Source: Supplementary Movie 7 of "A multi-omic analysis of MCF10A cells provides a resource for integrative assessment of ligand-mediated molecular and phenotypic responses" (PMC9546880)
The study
The authors treat MCF10A cells, a non-transformed human mammary epithelial line, with one of several ligands (EGF, HGF, OSM, or BMP2, IFNG or TGFB each with EGF) or PBS as control, and measure molecular and cellular responses over 48 h.

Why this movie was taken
It is one of seven live-cell movies, one per condition. The label in the frames reads MCF10A, HGF; the supplement's list order would put PBS seventh, so the label is followed here. Cells were plated on collagen-1, kept about 18 h in medium without EGF or insulin, then given HGF (stated dose 40 ng/ml) at 0 h. Single panel, grey phase contrast, no fluorescent marker. IncuCyte FLR, 10X objective, one image every 30 min, clock from 0.0 to 48.0 hr printed at lower right. No scale bar.

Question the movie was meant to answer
How do the number, shape, arrangement and movement of the cells behave over 48 h after HGF is added?

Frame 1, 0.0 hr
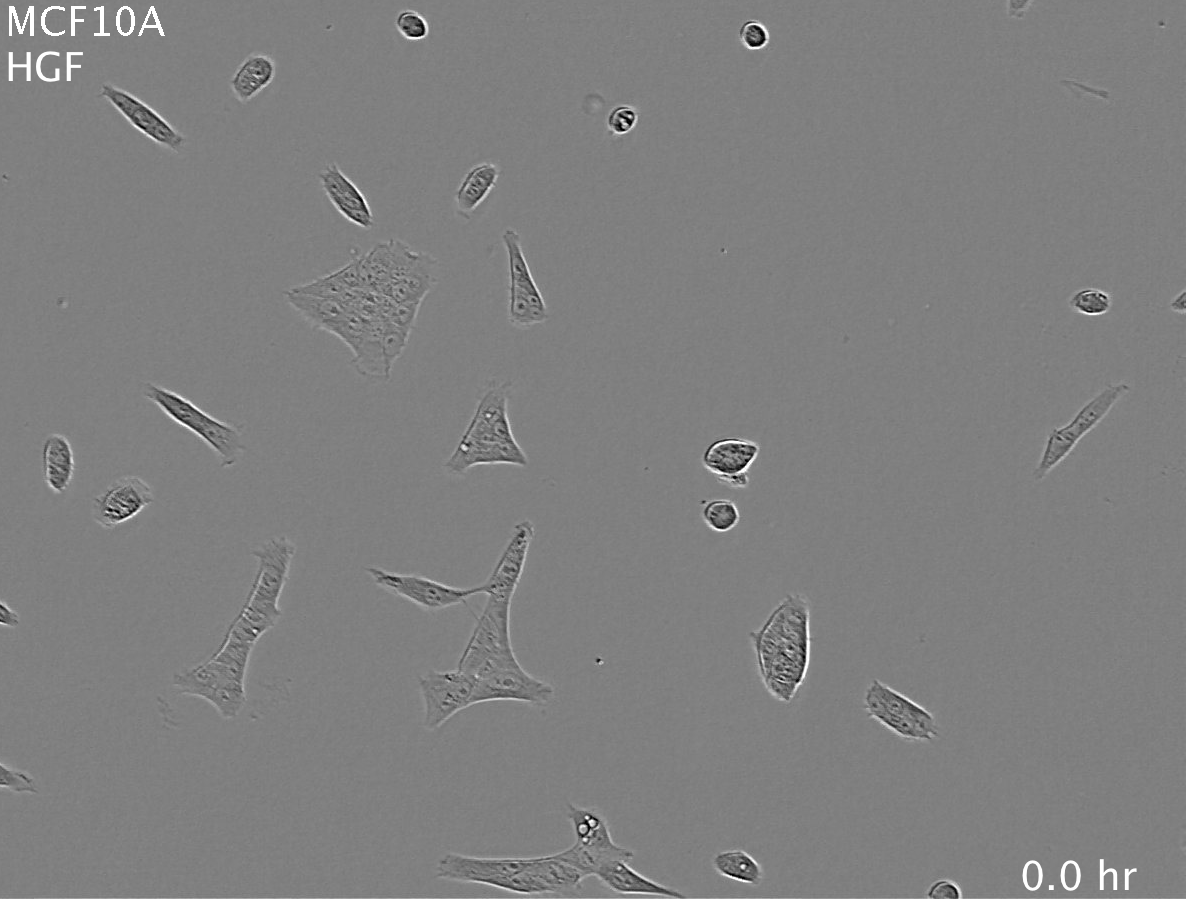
MCF10A cells are non-transformed mammary epithelial cells that grip collagen through integrins and hold each other through E-cadherin junctions. They normally depend on EGF and insulin to keep cycling and moving, and about 18 h without either should have left most of them in a low-signalling, largely non-dividing state. HGF, which stromal cells supply to epithelium in the breast, binds the receptor MET. In other epithelia MET drives ERK, PI3K and Rac signalling, which promotes division, lamellipodia and, in some lines, the break-up of colonies called scattering. The movie tests which of these HGF can do here without EGF.

At time zero, the cells are sparse and sit in small clusters, with most of the collagen bare. One island of roughly a dozen cells is thinly spread and its nuclei are readily seen. Other cells form short chains, spindle-shaped pairs or compact groups, and a few are rounded and bright-edged, so weakly spread, dying or possibly in mitosis. Several clusters have smooth, inward-curving edges between pointed corners, which suggests contractile tension strung between a few adhesion sites, and few cells show a broad lamellipodium. The cells look cohesive and quiet, though one frame cannot show movement, and any HGF response has yet to appear.

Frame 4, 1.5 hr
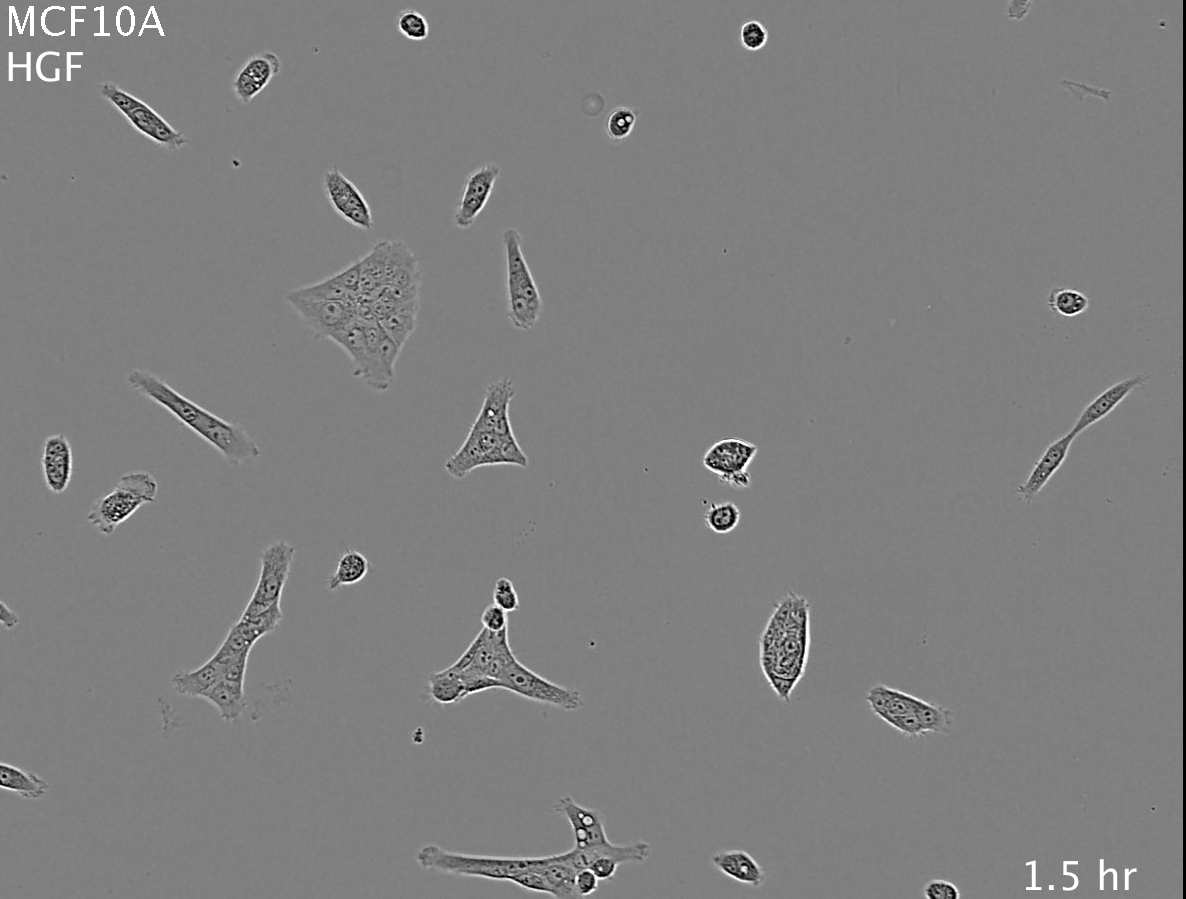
Some MCF10A cells are completing divisions they had probably begun preparing before HGF arrived. In the bottom cluster and at the tip of the branched colony, a cell rounds up by 1.0 hr and two smaller round cells replace it by 1.5 hr. A paired, bright body in the large island at 1.0 hr has flattened back into the sheet half an hour later, probably also a division. Going from G1 to mitosis takes many hours, so these cells were likely already in S or G2, and starvation had not fully stopped the cycle as the first note implied.

Motility is also picking up locally. One arm cell of the branched colony draws its link into a thin tether, detaches by 1.0 hr, then shortens and rounds. A spindle-shaped pair pulls in opposite directions, thinning its junction without breaking it, and a few cells extend thin lamellae. Early MET–Rac signalling could cause this, but starved cells may do it too. Most clusters remain cohesive, so there is no general scattering yet.

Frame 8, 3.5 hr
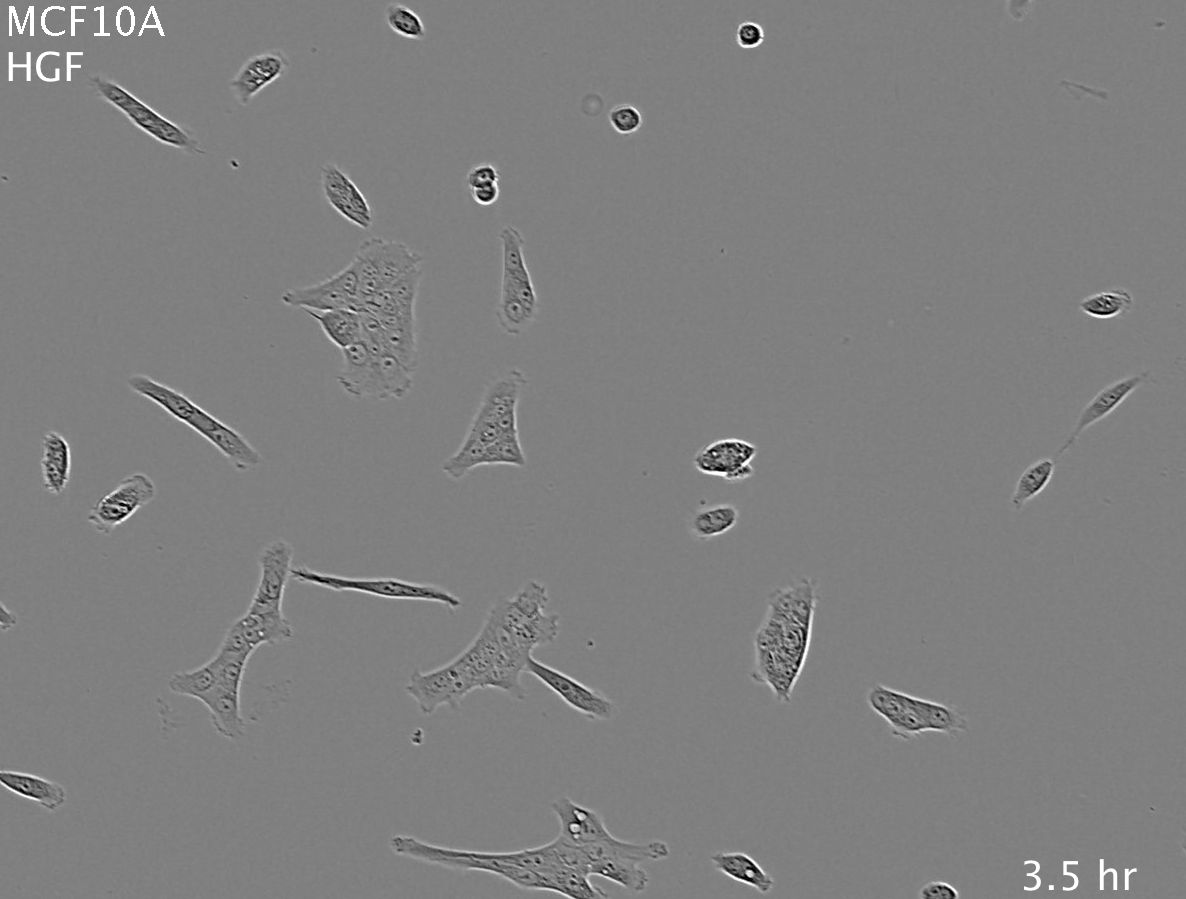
The cells are shifting from holding tension to spreading and crawling. The daughters born by 1.5 hr in the branched colony and bottom cluster have re-adhered and flattened by 2.5 hr. The branched colony then loses its inward-curving edges as ruffled lamellae spread from its margin. The compact group at right flattens too. Rac-driven actin assembly downstream of MET probably contributes, but post-mitotic respreading explains part of it.

The cell that left the branched colony stretches by 2.5 hr into a long bipolar spindle, reaching the neighbouring chain by 3.5 hr, so its rounding was probably retraction rather than death. The spindle pair's junction thins to a thread, nearly or fully parted, and its lower cell shortens as tension drops. A cleft opens between two cells at the large island's edge after 3.0 hr, though cohesion still dominates.

Above that island, an elongated body becomes two touching round cells between 3.0 and 3.5 hr, either one fast division or two sisters rounding together. This is still too early to credit HGF with cell-cycle re-entry.

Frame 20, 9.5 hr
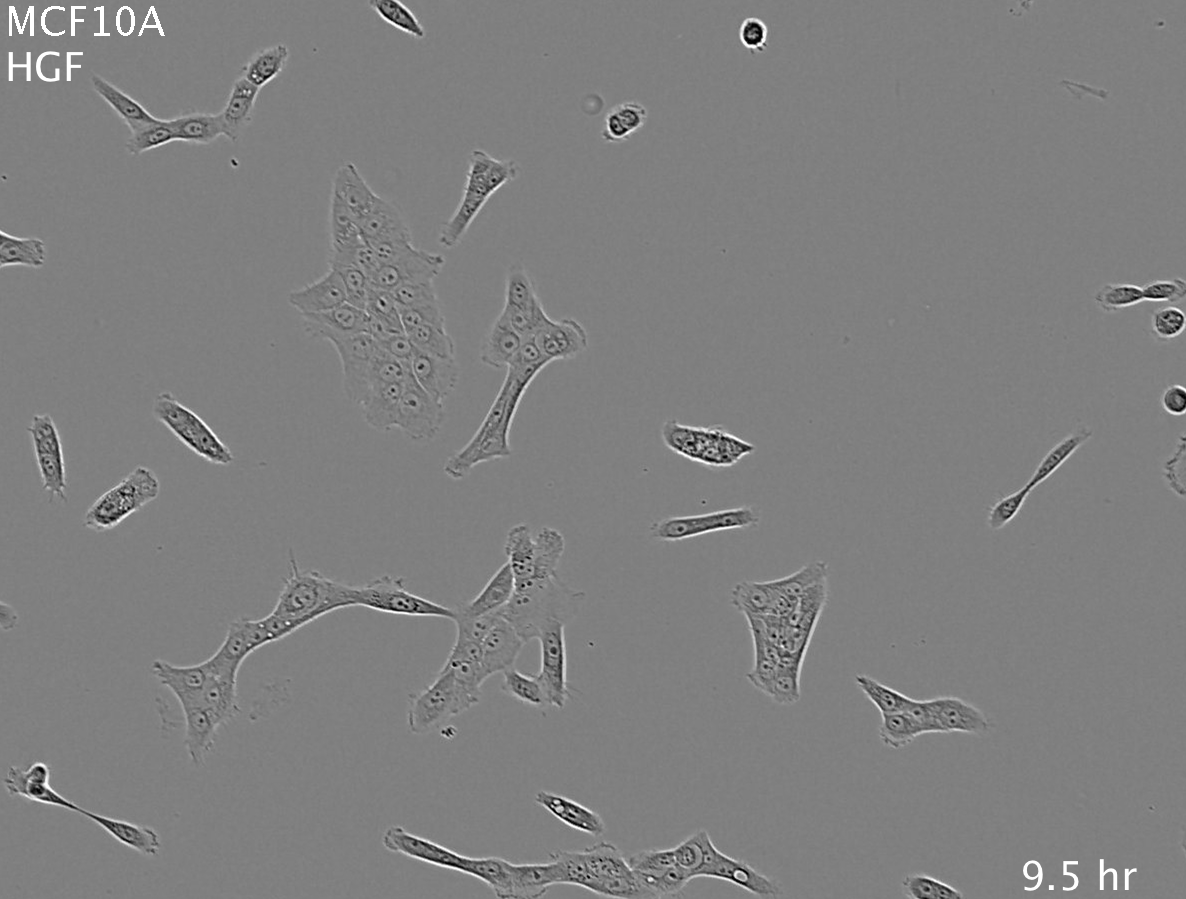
The MCF10A cells now migrate actively, yet they join more often than they scatter. The spindle that had left the branched colony contacts the neighbouring colony by 4.5 hr and keeps the two linked. The small group above the large island fuses with it by 5.5 hr, and the pair to its right joins the triangular group by 8.5 hr. Probably MET–Rac signalling drives protrusion while E-cadherin captures the contacts. The cells spread from about 13% of the field at the start to 20% by 8 hr, whereas cells in the PBS movie cover no more ground over the same hours, so this response is likely to depend on HGF.

Cells still detach: one leaves the bottom cluster by 6.5 hr, and the spindle pair separates completely.

Divisions continue. The lower cell of that pair rounds at 6.5 hr, is two-lobed by 7.0 hr and has become two tethered cells by 9.5 hr. Tethered round sisters appear at the right edge at 8.5 hr, and a lone cell near the top, round since the start, becomes two sisters at 9.0 hr, so long rounding need not mean death. Starved cells given PBS also divide early, so HGF cannot be credited with these divisions.

The two touching round cells have re-spread, which rules out lasting detachment or death.

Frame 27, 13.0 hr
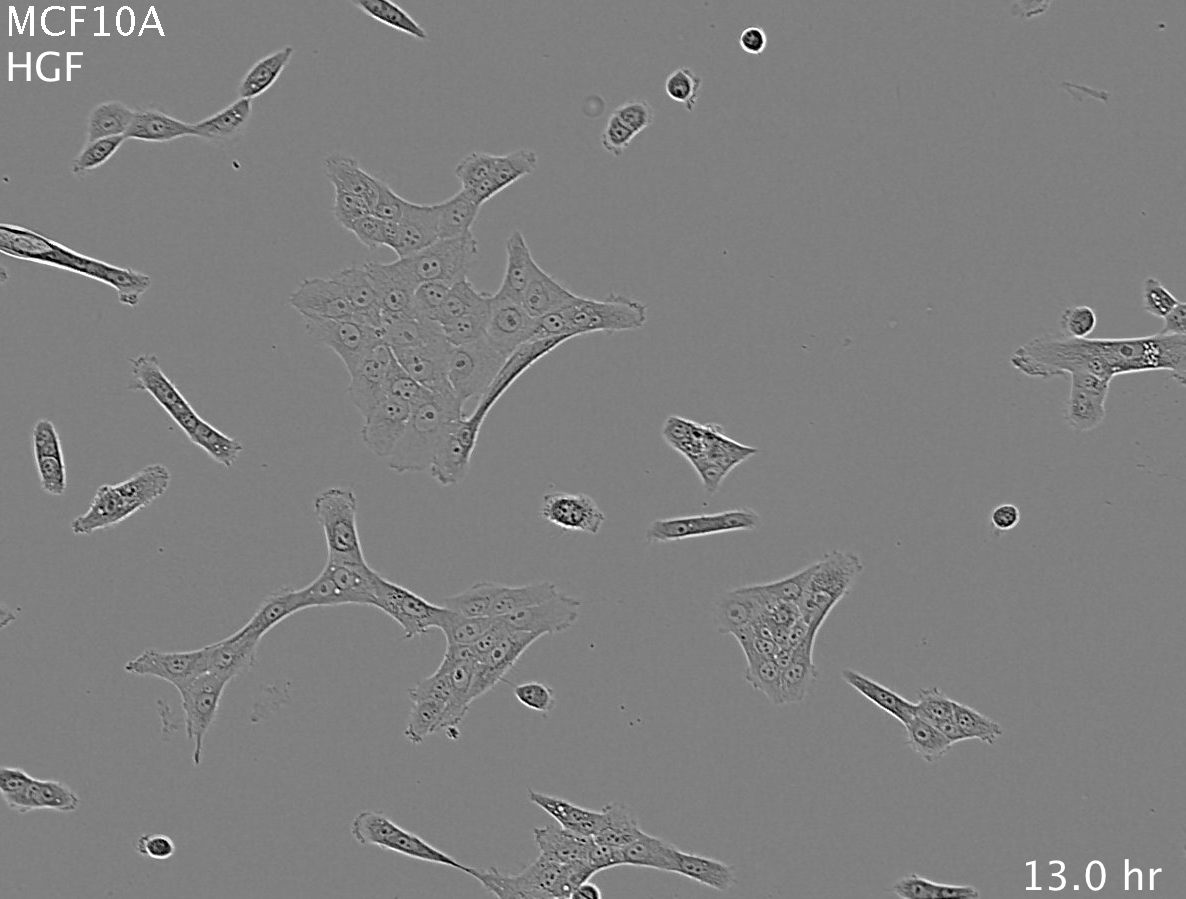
The MCF10A cells are coalescing into larger sheets while weakly held cells break away at the edges. The large island captures the small group above it, first as a narrow bridge by 10.5 hr, and its broad front meets the triangular group by 12.5 hr. E-cadherin probably secures these contacts, so protrusion under HGF is still building colonies more than dispersing them.

Where traction exceeds adhesion, cells separate. The branched colony sheds its upper lobe by 12.0 hr. A widely spread, vesicle-rich cell enters from the right and contacts the tethered pair at 11.0 hr; one partner stays with it, while the other's tether snaps by 13.0 hr and that cell rounds. The bottom-left pair also parts by 10.5 hr, leaving one cell round through 13.0 hr. Sudden recoil with loss of adhesion is likelier than mitosis there.

True divisions are quick: paired round cells in the branched colony at 10.0 hr and the small right-hand group at 12.0 hr re-flatten within half an hour. Whether HGF triggered them remains open.

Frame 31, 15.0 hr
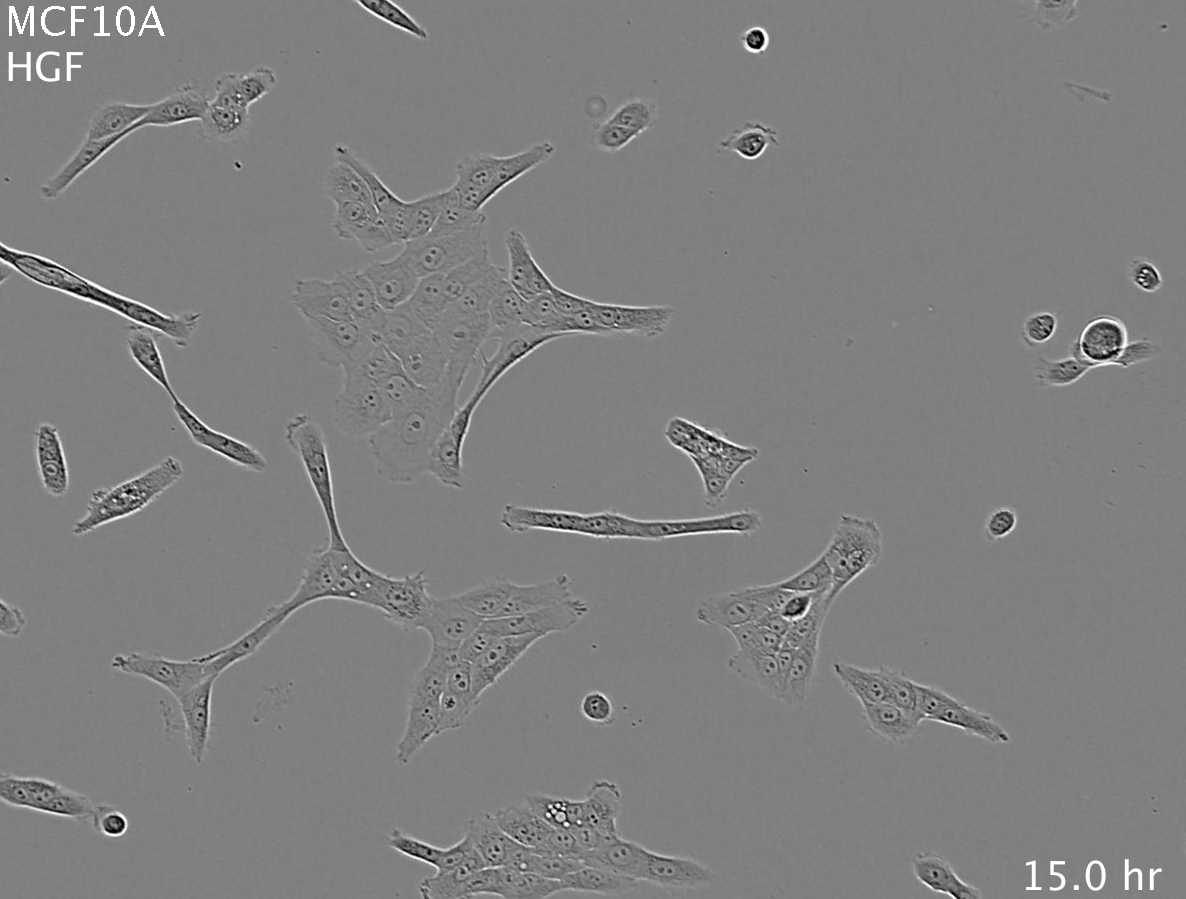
The MCF10A cells now repeatedly extend, pull back and reattach, so isolated cells explore the collagen and often rejoin neighbours. The rounded lone cell at right stretches into a spindle by 14.5 hr and rounds again by 15.0 hr. The one near the bottom-left pair elongates by 14.5 hr and reaches that pair at 15.0 hr, supporting reversible retraction over death. Two mid-field spindles join end to end, while the left-hand pair thins its junction to a stalk. Rac-driven protrusion balanced by Rho–myosin contraction probably underlies both outcomes.

Divisions continue: paired round cells appear at the upper-left chain and bottom cluster at 13.5 hr, probably also in the large island by 14.0 hr, and mostly flatten by 15.0 hr.

At right, the vesicle-rich cell collapses into a large sphere between 14.5 and 15.0 hr; mitotic rounding or sudden detachment would fit. In the triangular colony, a compact dark cell persists from about 14.0 hr without visible daughters, so mitosis and extrusion both remain possible.

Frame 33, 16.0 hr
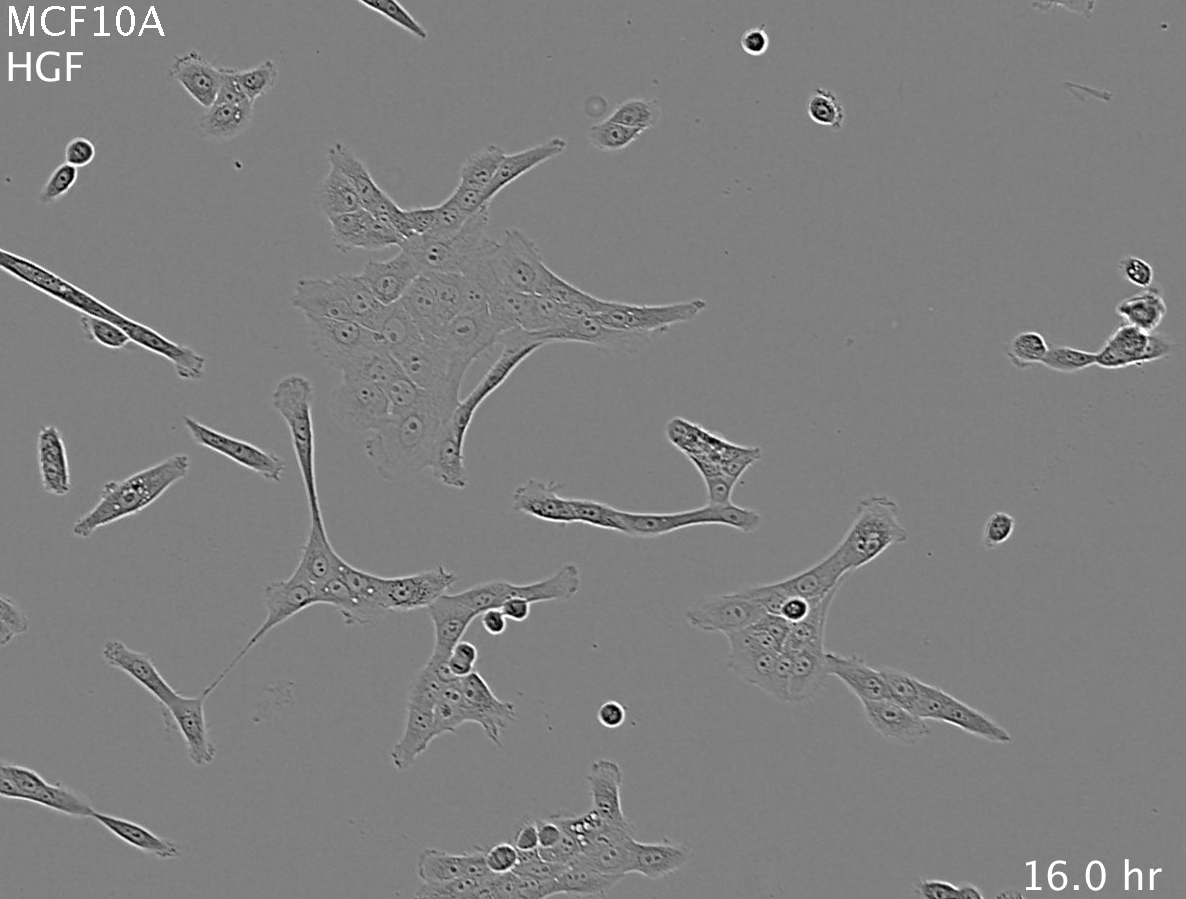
Several MCF10A cells divide almost together. In the branched colony two pairs of round sisters replace flat cells between 15.5 and 16.0 hr, and in the bottom cluster another likely pair appears beside a rounded cell. A cell rounding at the large island's upper neck at 15.5 hr has flattened again by 16.0 hr. About 16 h would allow some G1 cells to reach mitosis through MET–ERK signalling, so HGF-driven re-entry is now more plausible. Timing alone does not prove it, because cells in the PBS movie are also still dividing, one or two at a time, up to about 15.5 hr.

At right, the large sphere gives way to two bulky bodies, the upper one ragged-edged; mitosis with re-spreading or the start of death would both fit. The triangular colony's dark cell still shows no daughters after two hours, so extrusion or death is now likelier.

Traction still breaks weak links: the left-hand stalk snaps by 15.5 hr, and the upper-left chain splits by 16.0 hr, its two freed cells recoiling into compact bodies. Meanwhile the mid-field spindle chain joins the compact group above it, and the small right-hand group contacts the triangular colony.

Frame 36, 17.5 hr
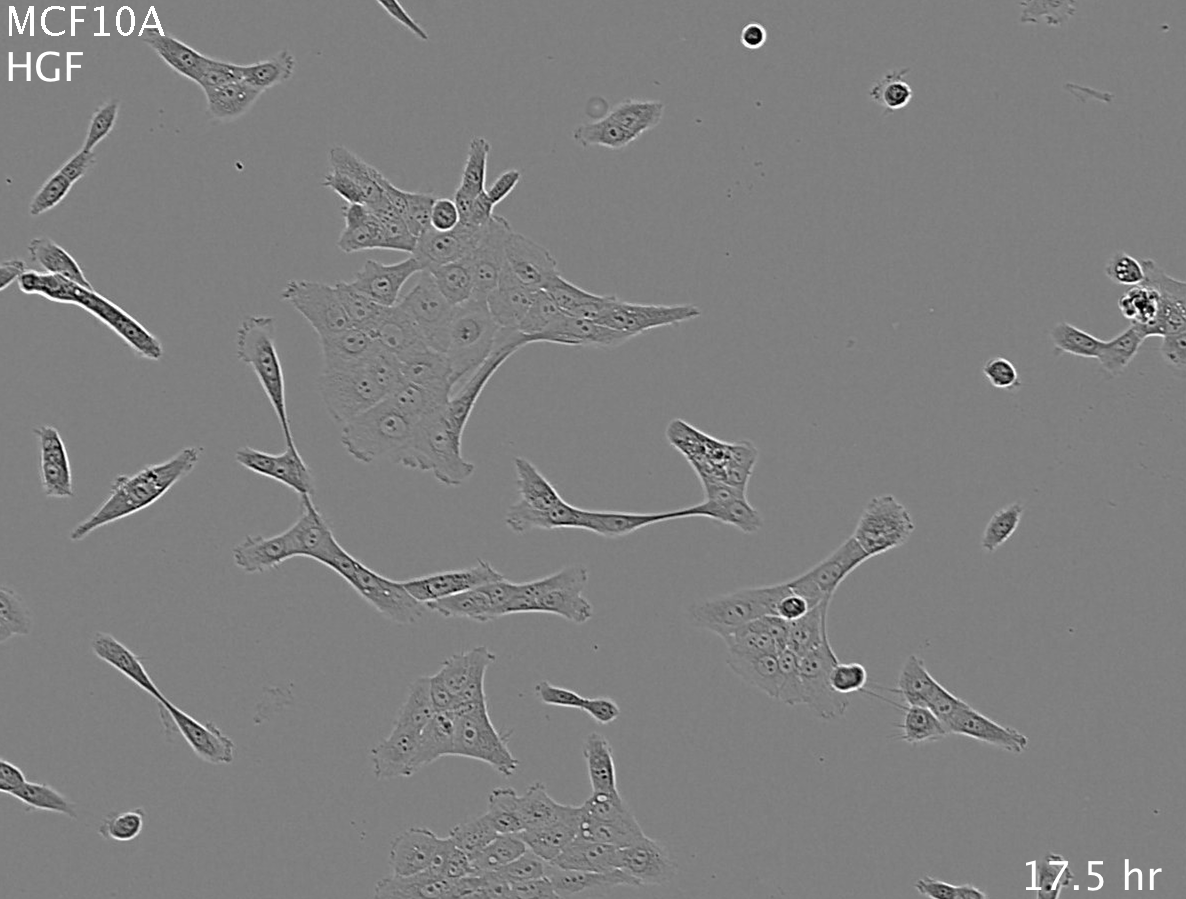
Mitosis and traction together are remodelling the MCF10A colonies. In the branched colony, the round sister pairs sat along the bridge between its lobes; by 16.5 hr that bridge is a beaded thread, and by 17.0 hr it has parted. Mitotic rounding probably weakened matrix grip just where migrating neighbours were pulling. The lower lobe flattens into a compact sheet, while the upper reaches the adjacent colony by 17.5 hr, so cells exchange partners more than they scatter. A spindle cell likewise joins that colony's long arm, whose opposite tether has snapped.

Divisions continue: the lone round cell below the branched colony becomes two linked bodies by 16.5 hr, then spindles. The upper-left recoiled pair re-extends as apparently three cells, so one was probably mitotic.

The right-hand group fuses with the triangular colony, then separates by 17.5 hr, leaving retraction fibres and a rounded cell. At far right, a blistered body atop spreading cells suggests death, weakening the earlier mitosis reading.

